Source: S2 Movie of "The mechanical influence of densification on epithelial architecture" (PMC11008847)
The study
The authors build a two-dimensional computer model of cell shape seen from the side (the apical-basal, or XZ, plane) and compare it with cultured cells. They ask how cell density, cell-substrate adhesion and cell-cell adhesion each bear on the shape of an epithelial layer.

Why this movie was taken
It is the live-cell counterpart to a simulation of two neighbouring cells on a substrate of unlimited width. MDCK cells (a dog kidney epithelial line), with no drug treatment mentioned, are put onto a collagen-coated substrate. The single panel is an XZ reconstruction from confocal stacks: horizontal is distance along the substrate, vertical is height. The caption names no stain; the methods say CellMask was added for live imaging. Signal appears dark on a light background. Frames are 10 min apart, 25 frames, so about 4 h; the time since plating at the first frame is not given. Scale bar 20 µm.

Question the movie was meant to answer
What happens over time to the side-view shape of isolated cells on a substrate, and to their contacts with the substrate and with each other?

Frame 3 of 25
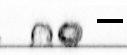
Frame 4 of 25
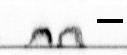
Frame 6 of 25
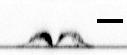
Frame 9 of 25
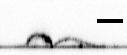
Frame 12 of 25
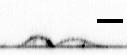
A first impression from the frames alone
Left cell stops sinking and becomes a steeper, near-semicircular dome for about 40 min around first contact, then resumes flattening. Seen: the left crown stays near 10-11 µm in frames 6-10 while the neighbour sinks from about 11 to 6.5 µm by frame 9. The left outer wall steepens, but the thin lamella beyond it does not retract. Flattening resumes in frames 11-12. A persistent lamella with a body that stays rounded argues against simple loss of adhesion. It points to higher cortical tension in the body, or to a delayed supply of surface, since the thick membrane pool is largest in this period. Inference: first contact could have triggered a transient RhoA/myosin response in one partner. The onset coincides with probable foot contact, but one pair cannot show cause. A passive two-cell model with fixed tension would not readily give a pause in only one cell.

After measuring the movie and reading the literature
One of two landing cells briefly stops flattening
In the only filmed pair of landing kidney cells, one cell stops flattening for about 40 minutes as a half-dome while its neighbour keeps sinking, then catches up; why it pauses was not tested.

Two MDCK cells land on collagen as spheres and flatten. In this one pair, one of the two cells pauses: the left cell's height is 11.3, 11.2, 11.1, 11.2 and 11.0 µm in frames 6-10 and then falls to 7.6 µm by frame 13, while the right cell falls from 12.0 to 7.7 µm over frames 6-10. The left slope goes from -2.3 to -0.06 to -1.14 µm per 10 min, with noise near 0.25 µm. A brightness-dependent outline gives a slow drift, 13.0 to 11.8 µm, so "near-stop" is safer than "stop".

Two details change. The lamella does not clearly retract, but its front also makes no net advance over frames 7-12; this holds at several cut-offs, while a gradient measure is erratic. If right, the whole cell stalls, not just its body. The bright membrane peaks at frame 6 and shrinks through the plateau. Steepening is modest, and the dome also shifts outward.

The cause is untested. There is no solitary-cell side view, no second slice, no repeat and no myosin or Rho marker. Onset is near foot contact, but the contact frame cannot be resolved, and the right cell touches the same neighbour without a comparable pause. A third cell's lamella enters at frames 8-10, so the pair is not isolated, though in this plane it meets the left cell only as flattening is resuming. Ordinary variation in spreading is my leading account, at about 45%: cells spreading alone show variable kinetics and quiescent edges, and a half-dome is a normal stage. I found no example of 40 min.

One result went against my earlier reading. I had concluded that no simulated cell pauses. With a criterion that finds the live plateau, neither cell of the two-cell simulation pauses, but both inner cells of the four-cell one do: they stay steep domes while the outer cells sink, then flatten late. So blocking spreading on both sides is enough, in the model, to give a temporary one-cell dome without added contractility. The first reader is right for the two-cell model and wrong if neighbours on both sides are allowed.

The paper does not report the live pause; Fig 2A shows frames 2, 4, 6 and about 22. What remains is one live example of a one-cell pause, absent from the two-cell model it is compared with. Solitary cells and full stacks aligned to landing would decide whether neighbours matter.

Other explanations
1. Out-of-plane change of the body or slice, about 20%. For: one slice only; left dome volume by rotation rises 2274 to 2957 µm3 (frames 6-9) then falls to 1971 by frame 13; right section area swings 340, 456, 319 µm2 in frames 1-3. Against: five flat frames, and the front does not advance; right volume also falls by frame 13.

2. Blocked spreading on more than one side, about 12%. In S4 both inner cells hold near 50-53 px as steep domes while outer cells sink from 49-50 to 41-42 px (plateau fractions 0.71 and 0.62, against 0.22 outside, 0.20 in S3 and 0.50 live left), then flatten late. For: same one-cell dome, pause and resumption, with no added contractility; a third cell is nearby. Against: in this plane it meets the left lamella only at about frames 13-16, when flattening has already resumed. A neighbour off the plane is not excluded.

3. RhoA/myosin response to first contact in one partner (first reader), about 12%. For: timing, steeper dome. Against: no marker, contact frame unresolved, 1 of 2 contacting cells, no clear retraction.

4. Delayed supply of surface from the thick membrane, about 8%. For: left signal held, then down 27% over frames 10-12. Against: the bright pool already shrinks during the plateau; may be a grazing cut.

5. Artefact, about 3%: drift, saturation and duplication checked; the same measure follows the right cell down.

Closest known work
PMC2581916 (opened in passages), nearest for mechanism: spreading fibroblasts have continuous protrusion, periodic contraction and quiescent edge regions without a neighbour. Differs: basal edge kinematics, short or local pauses, no height, no pairs.

PMC9090331 (opened in passages), nearest for shape: HeLa cells go from sphere to half-sphere in about 15 min, then extend lamellipodia; speed varies between cells. Differs: single cells, no 40 min height plateau in the passages read.

PMC6310885 (opened in passages): fast then slow spreading, large variety between cells. Differs: area from below, mesenchymal-type cells.

PMC11008847, source (opened in passages; S4 measured): simulated inner cells pause as domes and later flatten. Differs: simulation, two-sided contact, not remarked on.

PMC5988567, PMC4398973 (not opened, search result only): contact inhibition of locomotion in migrating cells.

Left as new: one live MDCK example of a one-cell height plateau of about 40 min in side view.

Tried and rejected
- My first model test found no plateau in 6 of 6 simulated cells. Its window began at 1.65 x final height and missed the pause; a criterion that finds the live plateau gives 2 of 6, both inner S4 cells. I withdraw the claims that no model cell pauses and that the rule slows cells permanently.
- Lamella front by steepest gradient: erratic; threshold fronts kept with less confidence.
- Right front after frame 8: method-dependent.
- Exact contact frame: not resolvable.
- Volume by rotation: not decisive.
- Third cell as in-plane trigger: too late.
- S1 as a repeat: wrong view.
- Ten searches found no report of a one-sided pause in a landing pair; older subscription papers are outside this library.

